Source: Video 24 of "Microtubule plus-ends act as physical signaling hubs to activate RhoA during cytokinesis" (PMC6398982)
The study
The authors film dividing Drosophila S2 cells, flattened on concanavalin A-coated glass, by live TIRF microscopy, which shows only the part of the cell close to the glass. They study where regulators of cytokinesis are found and what controls this.

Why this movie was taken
RacGAP50C is a subunit of the centralspindlin complex. This cell expresses a C-terminal truncation (amino acids 1-526 of 625, ΔC-RacGAP50C), introduced by transient transfection; no depletion of the endogenous protein is mentioned for this movie. ΔC-RacGAP50C is tagged with EGFP (green) and α-tubulin with Tag-RFP-T (red, microtubules). Top left: microtubules (MT), grey. Top right: ΔC-RacGAP50C, grey (labelled "C-RacGAP50C"). Bottom left: merge. Bottom right: clock (min:s), 00:00 to 03:15. Frames are 5 s apart, taken after anaphase onset; it is not stated whether 00:00 is anaphase onset itself. Scale bar 5 µm.

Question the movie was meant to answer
Where in the dividing cell is the truncated RacGAP50C found relative to the microtubules, and does this change over time?

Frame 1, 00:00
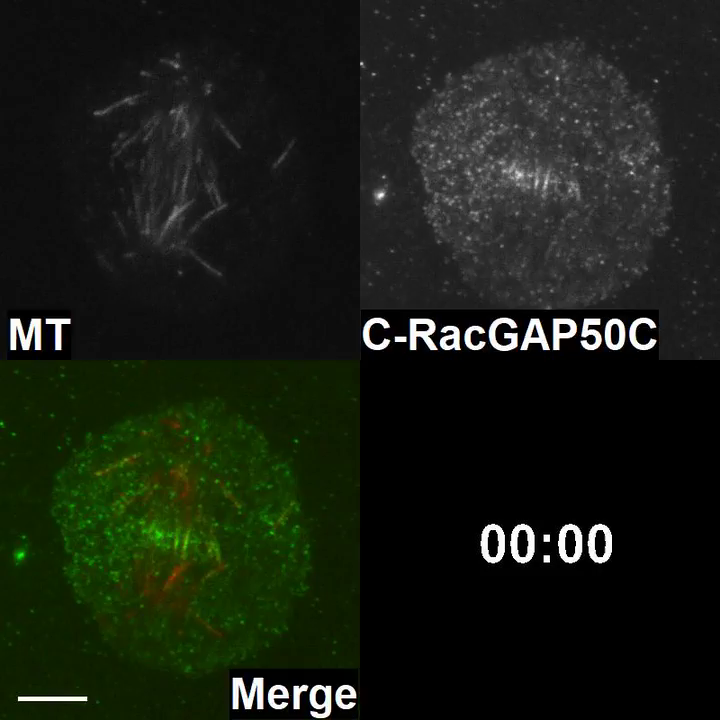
This Drosophila S2 cell is early in its exit from mitosis, when the anaphase spindle has to tell the cortex where to divide. Centralspindlin, a complex of the kinesin-6 Pavarotti and RacGAP50C, normally bundles antiparallel microtubule plus ends at the midzone. In other work, RacGAP50C also recruits and activates the RhoGEF Pebble/Ect2, so that RhoA builds a contractile actomyosin ring at the equator. Astral microtubules could carry the same signal to the cortex. The experiment asks whether RacGAP50C lacking its last 99 residues still reaches these places and stays there. Its N-terminal part, which binds Pavarotti in other studies, remains, and endogenous RacGAP50C is probably present too.

At this moment the spindle runs between two poles, with individual astral microtubules splaying toward the cortex, and the outline shows no furrow. ΔC-RacGAP50C already forms a band of short streaks across the midzone, parallel to the spindle axis, as expected if it sits on overlapping interpolar bundles. It also weakly decorates some astral microtubules along their length. Many puncta lie over the glass-facing surface, apparently more densely toward the flanks than near the lower pole. Similar specks outside the cell mean that some may be background, so cortical binding is not yet established.

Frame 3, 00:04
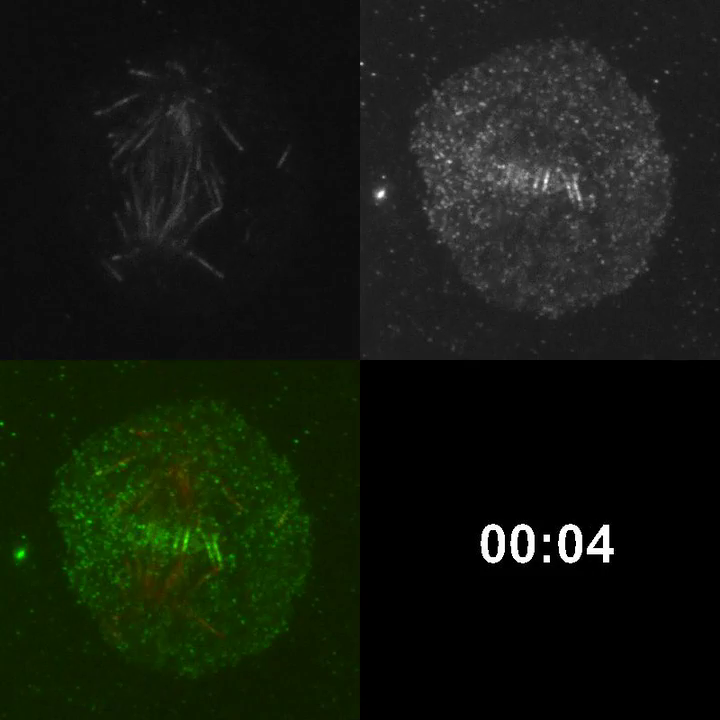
Centralspindlin containing ΔC-RacGAP50C appears to be concentrating on individual antiparallel bundles of the midzone. Within one frame interval, the streaks on one side of the equator have resolved into a few brighter, short rods, while the rest of the band stays more diffuse. The outermost rods lie where microtubules descending from the upper pole approach a bent microtubule from the lower pole, which fits plus-end overlap at the spindle's edge. The truncated protein probably gets there through its retained Pavarotti-binding region, so the last 99 residues seem dispensable for this step. Bundles moving closer to the glass, into the TIRF field, could also brighten them.

The astral array is turning over: a microtubule near the lower pole has become visible, an isolated one by the far flank looks shorter, and several others barely change. Surface puncta remain scattered without an equatorial cortical band, and the cell has not begun to furrow.

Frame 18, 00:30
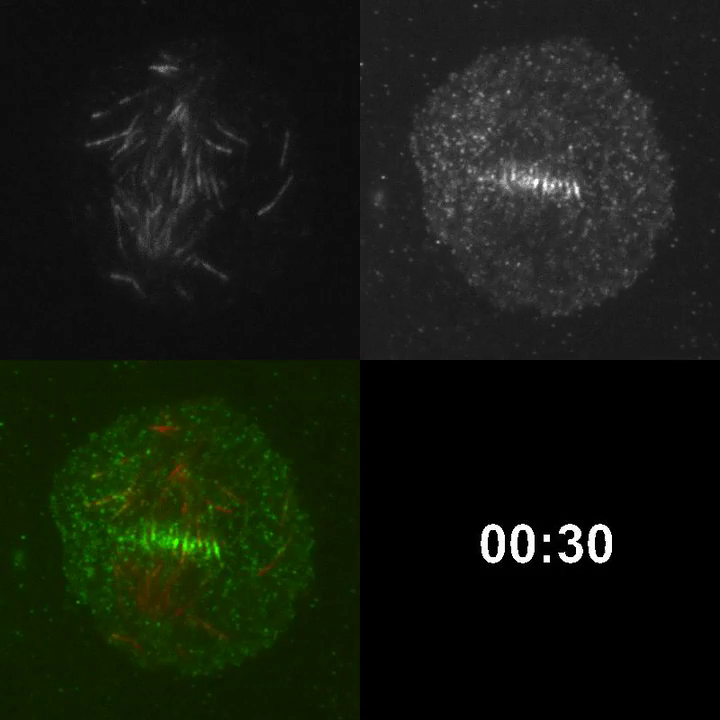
The cell is assembling its central spindle. Over 26 seconds, ΔC-RacGAP50C has gone from a patchy band with a few clear rods to a nearly continuous row across most of the midzone, and its signal there has risen by about a quarter. The middle of the band was loaded first, the edge bundles on one side brightened next, and the opposite end filled in by about 00:15 to 00:25. The rods also became shorter along the spindle axis, from nearly 2 µm to about 1 µm, and the outermost ones aligned with their neighbours, which suggests that antiparallel overlaps are being brought into register. Pavarotti carrying the complex toward plus ends, and centralspindlin clustering there, probably drive this. The truncated protein therefore accumulates on bundles without its last 99 residues, though partnering with endogenous centralspindlin could help.

Astral microtubules remain dynamic: one persists by the far flank, and a second has appeared near it and lengthened, both only faintly decorated. ΔC-RacGAP50C shows no comparable build-up at their outer ends or on the equatorial cortex. Surface puncta look slightly dimmer, but focus shifts and bleaching prevent reading this as transfer to the midzone. No furrow has formed.

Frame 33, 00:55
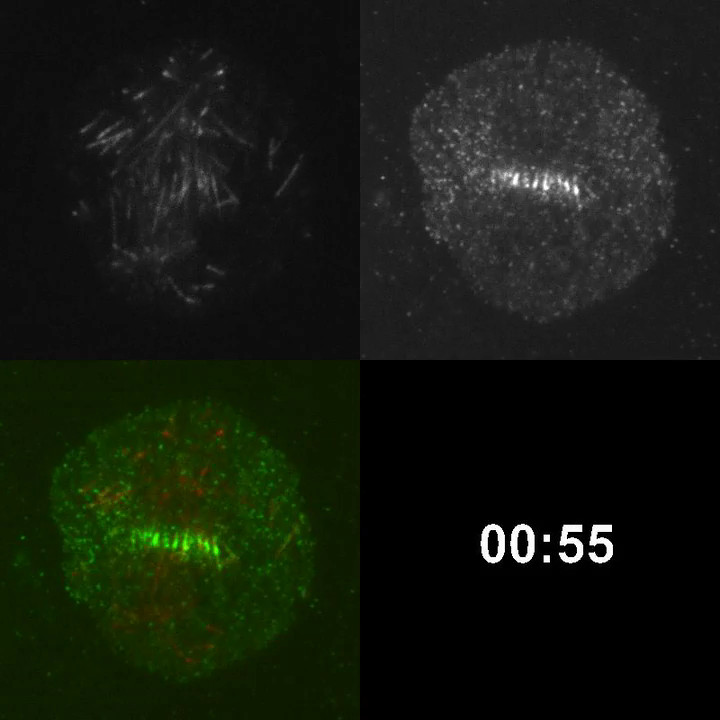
The spindle is elongating while its antiparallel overlaps hold together, as in anaphase B. The lower aster's focus has moved outward, taking the pole-to-pole distance from roughly 10 to 13 µm, probably by sliding of interpolar microtubules or pulling on astral ones. The ΔC-RacGAP50C row stays put between the separating poles: it spans about 6.5 µm, its rods remain about 1 µm long, and they are more clearly separated, with the edge bundles most compact. Microtubules still extend beyond both sides, so the protein is confined to a narrow part of each bundle, probably by plus-end transport and clustering. Beyond one end of the row, ΔC-RacGAP50C faintly marks a small V of microtubules, perhaps a new overlap forming.

The asters are reorganizing. As the lower pole moves, its focused array gives way to sparse short segments near the glass, through turnover or by leaving the TIRF field. Several near-parallel microtubules gather at one upper flank, some carrying ΔC-RacGAP50C. The isolated microtubule opposite first grew outward, then lost its inner end.

Surface puncta now look sparser over both polar regions than at the flanks. This suggests polar clearing, though uneven contact with the glass could contribute. They form no narrow equatorial band, and no furrow has begun.

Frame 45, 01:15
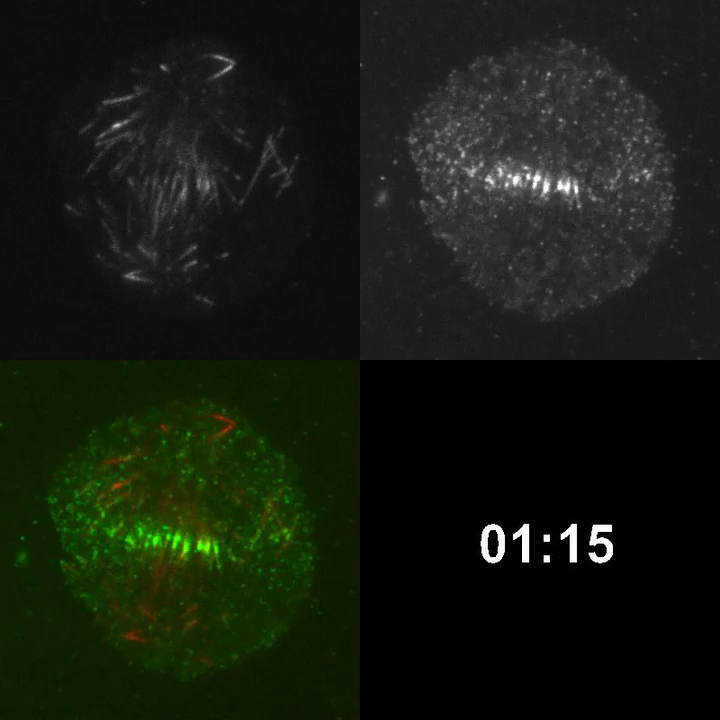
Centralspindlin is extending from the central spindle toward the equatorial flanks. The ΔC-RacGAP50C row keeps its short rods but now continues at one end into looser streaks and clusters, where the protein is probably loading onto newly forming or peripheral overlaps. At the opposite flank, the lone microtubule has been joined by several that cross it, and ΔC-RacGAP50C marks parts of this group.

Microtubules near the upper pole carry little ΔC-RacGAP50C, including a sharply bent one at the cell edge, either a microtubule buckling against the cortex or two meeting there. Binding therefore seems to favour equatorial microtubules, perhaps because they are more stable or overlap.

The lower aster has regained several microtubules near the glass, so its earlier sparseness was temporary rather than lasting disassembly.

Surface puncta are denser around the equatorial flanks than over the poles, but remain a broad zone without a tight cortical band. No clear furrow has begun.

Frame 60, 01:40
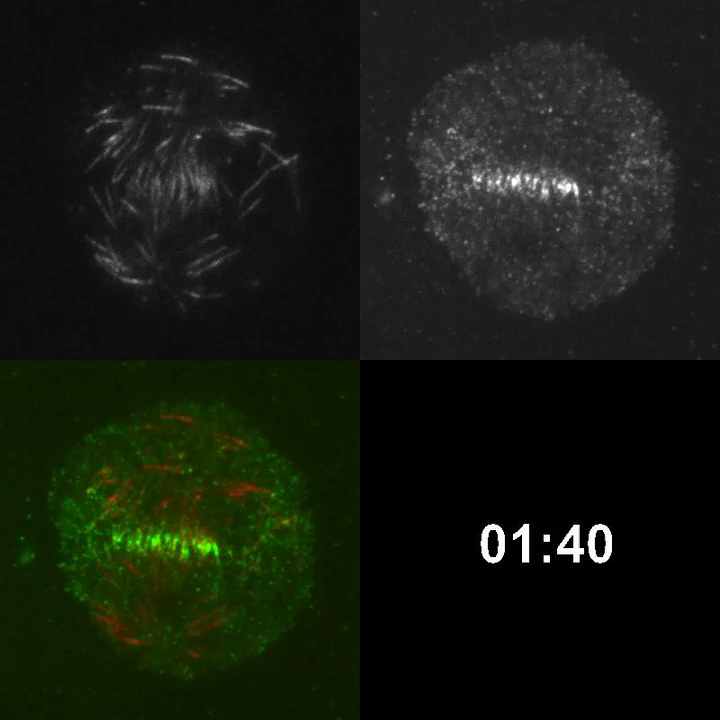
The spindle is separating into a compact central bundle array and two spreading asters, as expected in later anaphase, with the poles now roughly 14 to 15 µm apart. The looser ΔC-RacGAP50C streaks at one end of the midzone have become rods aligned with the rest, so peripheral overlaps seem to have been drawn into register. The row has thereby grown from about 6.5 µm at 00:55 to nearly 8 µm, all of it at that end, and it remains the strongest site, arguing for stable retention on antiparallel bundles.

Astral microtubules have lengthened and multiplied at both poles. Near the upper pole, several now curve along the cell edge, probably deflected by the cortex as they grow. The sharply bent microtubule there first looked like a crossing and then came apart, favouring two microtubules meeting over one buckling. These polar microtubules carry almost no ΔC-RacGAP50C, whereas those converging on the equatorial flank carry a little.

Surface puncta have hardly changed and stay richest at the flanks. No narrow cortical band or furrow has formed, so bundle loading has not yet been matched by cortical concentration.

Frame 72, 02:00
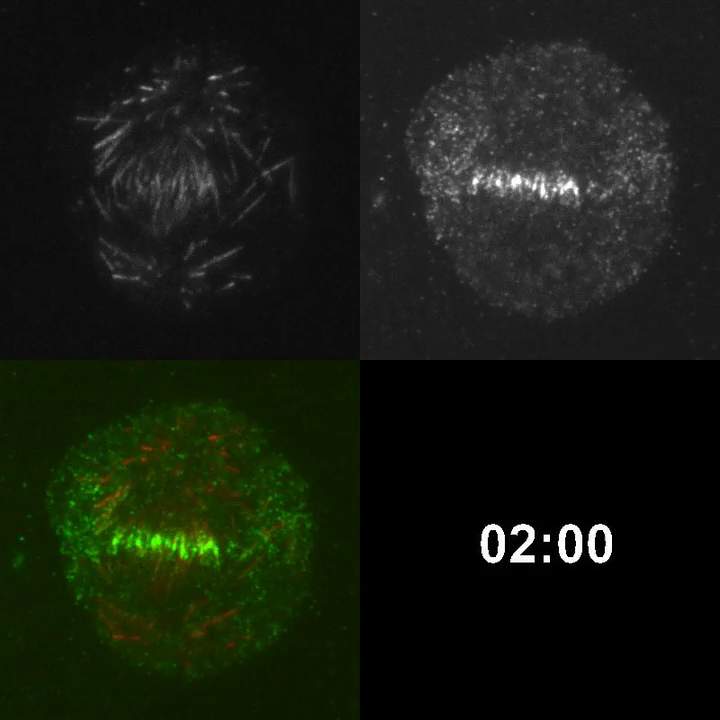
Centralspindlin containing ΔC-RacGAP50C is increasing at both ends of its range: the midzone row, which holds the same span of nearly 8 µm, has brightened by about 15%, and the glass-facing surface of both equatorial flanks has gained protein too. Puncta have become more prominent at the flanks, especially where astral microtubules gather at one upper flank, while both polar regions remain sparser. Because midzone and flanks rise together, the flank pool is not simply protein lost from the bundles. Delivery or stabilization by nearby microtubules could produce this pattern, as could direct cortical binding with clearance from the poles. The puncta still form broad patches without a clear build-up at individual microtubule tips.

The upper aster has been remodelled: its long microtubules curving along the cell edge gave way within about 15 s to shorter, more radial segments, probably through catastrophe and regrowth, though some may have left the TIRF field. In contrast, microtubules at the flanks persist better and some carry ΔC-RacGAP50C, which supports preferential binding to stable or bundled equatorial microtubules. No furrow has formed.

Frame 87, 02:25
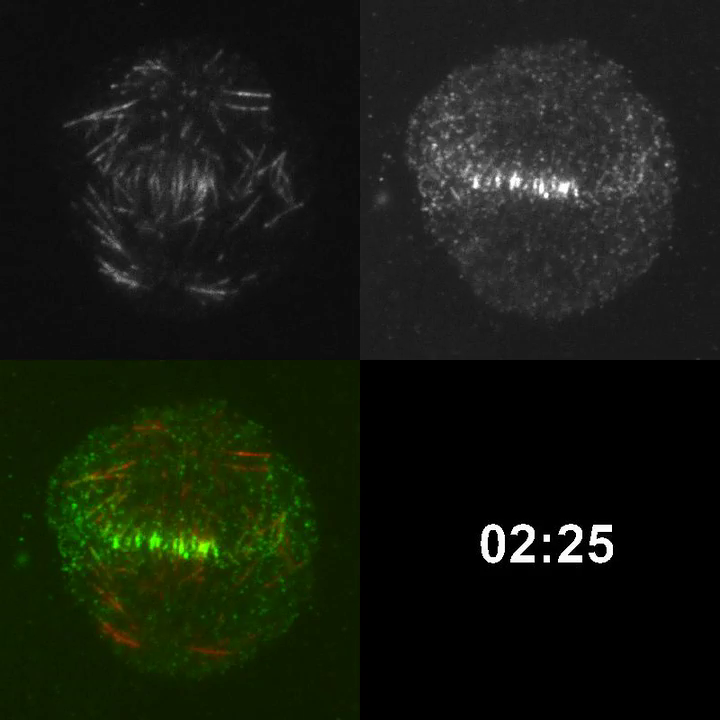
Astral microtubules from both poles are now populating the equatorial flanks, bringing possible new overlap sites close to the cortex. At the flank beside the lower aster, microtubules extended toward the equator from about 02:10 and were then joined by near-parallel neighbours. At the opposite flank, a few crossing microtubules have become a small cluster around the persistent bent one. ΔC-RacGAP50C marks short streaks along parts of both groups, so the truncated protein can bind microtubules outside the central spindle, probably where they are bundled or stabilized. Two microtubules extending from the upper pole to the cell edge carry almost none, again arguing against uniform binding.

The midzone row keeps its position and span, but its rods are more clearly separated, with wider gaps toward one end. Bundles probably continue to coalesce, though some may have left the TIRF field.

Flank puncta remain a broad patch rather than tightening into an equatorial band, and no furrow has begun, so microtubule arrival has not yet produced focused cortical accumulation.

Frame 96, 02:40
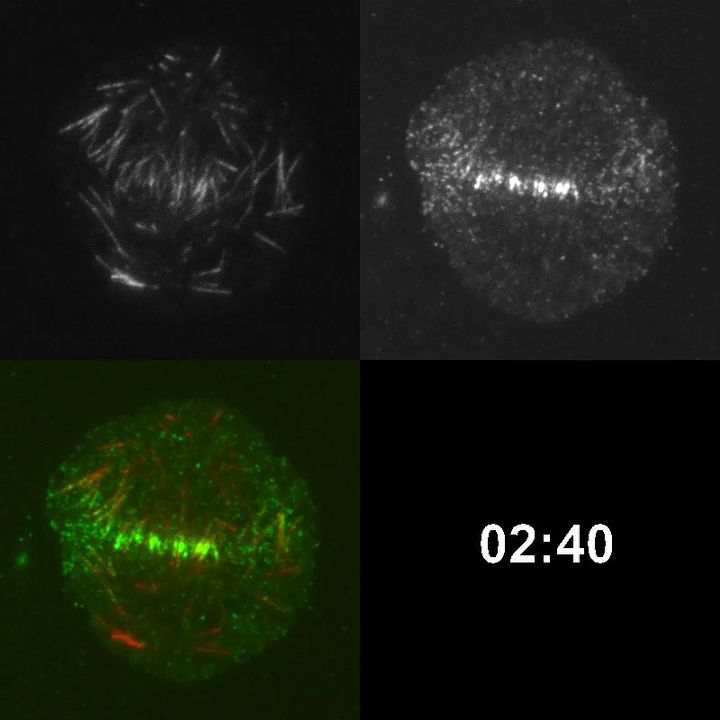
Centralspindlin is becoming more focused around the equator as microtubules stabilize or gather at both flanks. At the flank beside the upper aster, scattered ΔC-RacGAP50C puncta have partly lined up into streaks along microtubules converging on the midzone, visible from 02:30 and running into the row's end by 02:35. At the opposite flank, the microtubule cluster has persisted and carries more ΔC-RacGAP50C, with puncta grouped around it. Both polar surfaces have changed little, so equatorial contrast has risen by gain at the flanks rather than by further polar clearing. The truncated protein is probably captured by bundled or stabilized microtubules, with nearby cortical binding also possible.

Selective turnover fits this: the two long, almost unlabelled microtubules from the upper pole to the cell edge were intact at 02:30, shorter at 02:35 and gone by 02:40, probably through catastrophe, while the decorated flank groups survived. Whether ΔC-RacGAP50C stabilizes them or simply prefers stable ones remains open.

The midzone row keeps its span and brightness. The cell outline has not moved inward at either flank, so no furrow has begun.

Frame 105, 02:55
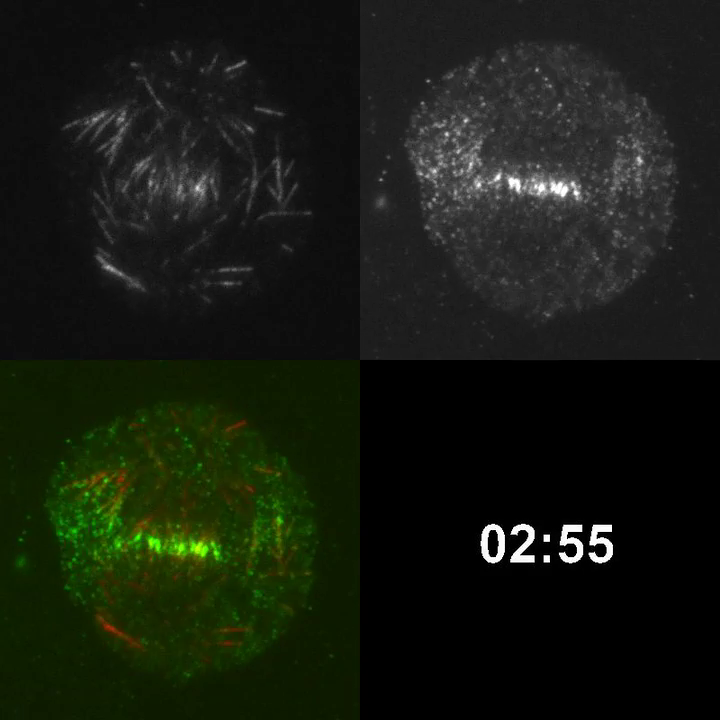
Centralspindlin at the equatorial flanks has reached a plateau, while the central spindle has begun to lose it at one end. At the flank beside the upper aster, ΔC-RacGAP50C stays as abundant as at 02:40 but is less ordered: most outer streaks have faded into a dense patch of puncta reaching the cell edge, many of them off any visible microtubule, while the innermost astral microtubules still carry some. Puncta away from microtubules would fit retention at the cortex; in worms and human cells the C1 domain of the RacGAP subunit attaches centralspindlin to membrane (PMC4552957), and the truncation probably keeps that domain. Microtubules just above the TIRF field could also hold some. At the opposite flank, ΔC-RacGAP50C runs along two near-parallel microtubules, with puncta around them.

A bright bundle near the lower pole persists throughout this interval yet stays almost unlabelled, so stability or bundling alone does not explain binding; equatorial position or overlap polarity probably matters.

The midzone row has weakened by about a fifth at the end facing the dense patch, by unloading or by bundles leaving the TIRF field, while the rest holds. Because the flank gained nothing over the same 15 s, a direct transfer from row to flank is not supported. No furrow has formed.

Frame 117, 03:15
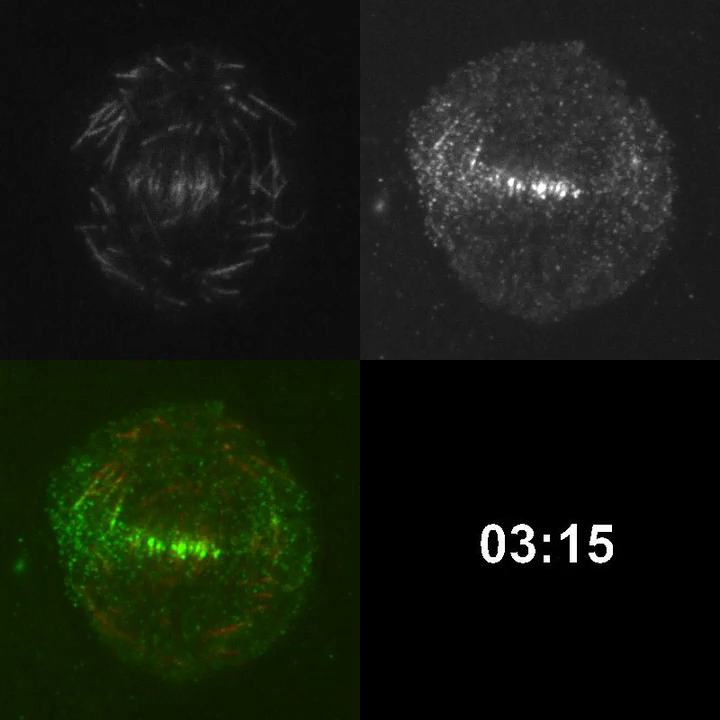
Centralspindlin remains split between a strong midzone store and a broader flank pool of puncta and microtubule-bound streaks. At the flank beside the upper aster, the innermost streak has stayed on its microtubule and now nearly meets the midzone row, and by this frame further streaks lie along neighbouring converging microtubules. The total there has not changed, so the flank pool is being rearranged rather than enlarged; microtubules swinging through or into the TIRF field could cause this as easily as exchange with the surface. The row's end facing this flank is still weak, about a quarter below its level at 02:40, so the brightest part of the row is now shorter.

The asters keep remodelling. At the opposite flank, several short, near-parallel microtubules became visible at 03:10, probably from the lower aster. One of them ends in a hook at the cell edge, probably bent by the cortex as it grew. The bright polar bundle has thinned into longer, dimmer strands and still carries little ΔC-RacGAP50C.

By this last frame, the truncated protein has been held at midzone bundles and enriched at the equatorial flanks, but has not formed sustained microtubule-tip clusters or a tight cortical band. No furrow has formed, but 3 min 15 s is probably too short to conclude that cytokinesis fails.

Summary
In anaphase, centralspindlin bundles antiparallel microtubules at the midzone and, in other work, activates RhoA signalling at the equatorial cortex. Here ΔC-RacGAP50C begins as a partial band of midzone streaks (00:00). By 00:30 it is a row of rods about 1 µm long, with microtubules extending beyond both sides. This fits retention at antiparallel overlaps, probably through the N-terminal region that binds and activates Pavarotti (PMC4838857). The poles move apart from roughly 10 to about 14 µm, mostly by 01:40, while the row stays between them. The row lengthens at one end, from about 6.5 µm (00:55) to nearly 8 µm (01:40), and brightens until about 02:00 to 02:10. The same end then weakens by about a quarter (02:40 to 03:15).

The asters turn over throughout. Polar astral microtubules carry little of the protein after the first half minute, whereas some at the equatorial flanks carry it. Surface puncta are denser at the flanks from the start, and this contrast grows from about 01:10 to 02:40, then levels off. No tight cortical band, and no inward movement of the cell outline, appears within 3 min 15 s.

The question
The truncated protein sits in the middle of interpolar bundles, accumulates there until about 02:00, and remains to 03:15. It also becomes broadly enriched at the equatorial flanks, partly along astral microtubules (02:40, 03:15), with little on polar ones.

I saw no sustained accumulation at microtubule tips. This matters because the study's movie of full-length RacGAP50C shows bright clusters at the ends of polar and equatorial microtubules for several minutes. There, about 40% of measurable microtubules had one end more than twice as bright as the shaft, against about 6% here. The comparison suggests that the last 99 residues are needed for tip clusters but not for the midzone. It rests on one cell each, at unknown expression levels, and faint or brief tip binding could be missed at 5 s intervals. Endogenous RacGAP50C is probably present, so midzone targeting could be partly borrowed. Whether flank puncta are on the cortex or on microtubules just above the TIRF field is unresolved.

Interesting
1. ΔC-RacGAP50C distinguishes flank from polar microtubules: its signal on flank microtubules is about 1.4 times that just beside them, against about 1.1 times at the poles, even where polar ones are bright (02:40, 02:55). Overlap polarity, stability or local regulation could explain this. I am fairly confident of the pattern, not its cause. Plus-end tracking with an EB1 marker, or inhibiting Aurora B, would help separate these.

2. The two flanks differ: the one nearer a midzone end is richer from the start and gains more (by about 40% to 02:40). The midzone might supply it, but the row was brightening during most of that gain, and that flank might simply have more suitable microtubules or better glass contact. Confidence is low, from one cell. Measure distance against enrichment in many cells with a membrane marker, or photoconvert midzone protein and follow it.

3. Midzone and tip targeting appear separable. The study's movie of RacGAP50C lacking its PTIV motif likewise shows a strong midzone without obvious tip clusters, so loss of EB1-dependent tip loading is a plausible common cause. Confidence is moderate. Repeating this after depleting endogenous RacGAP50C, and restoring an EB1-binding motif to the truncation, would test it.

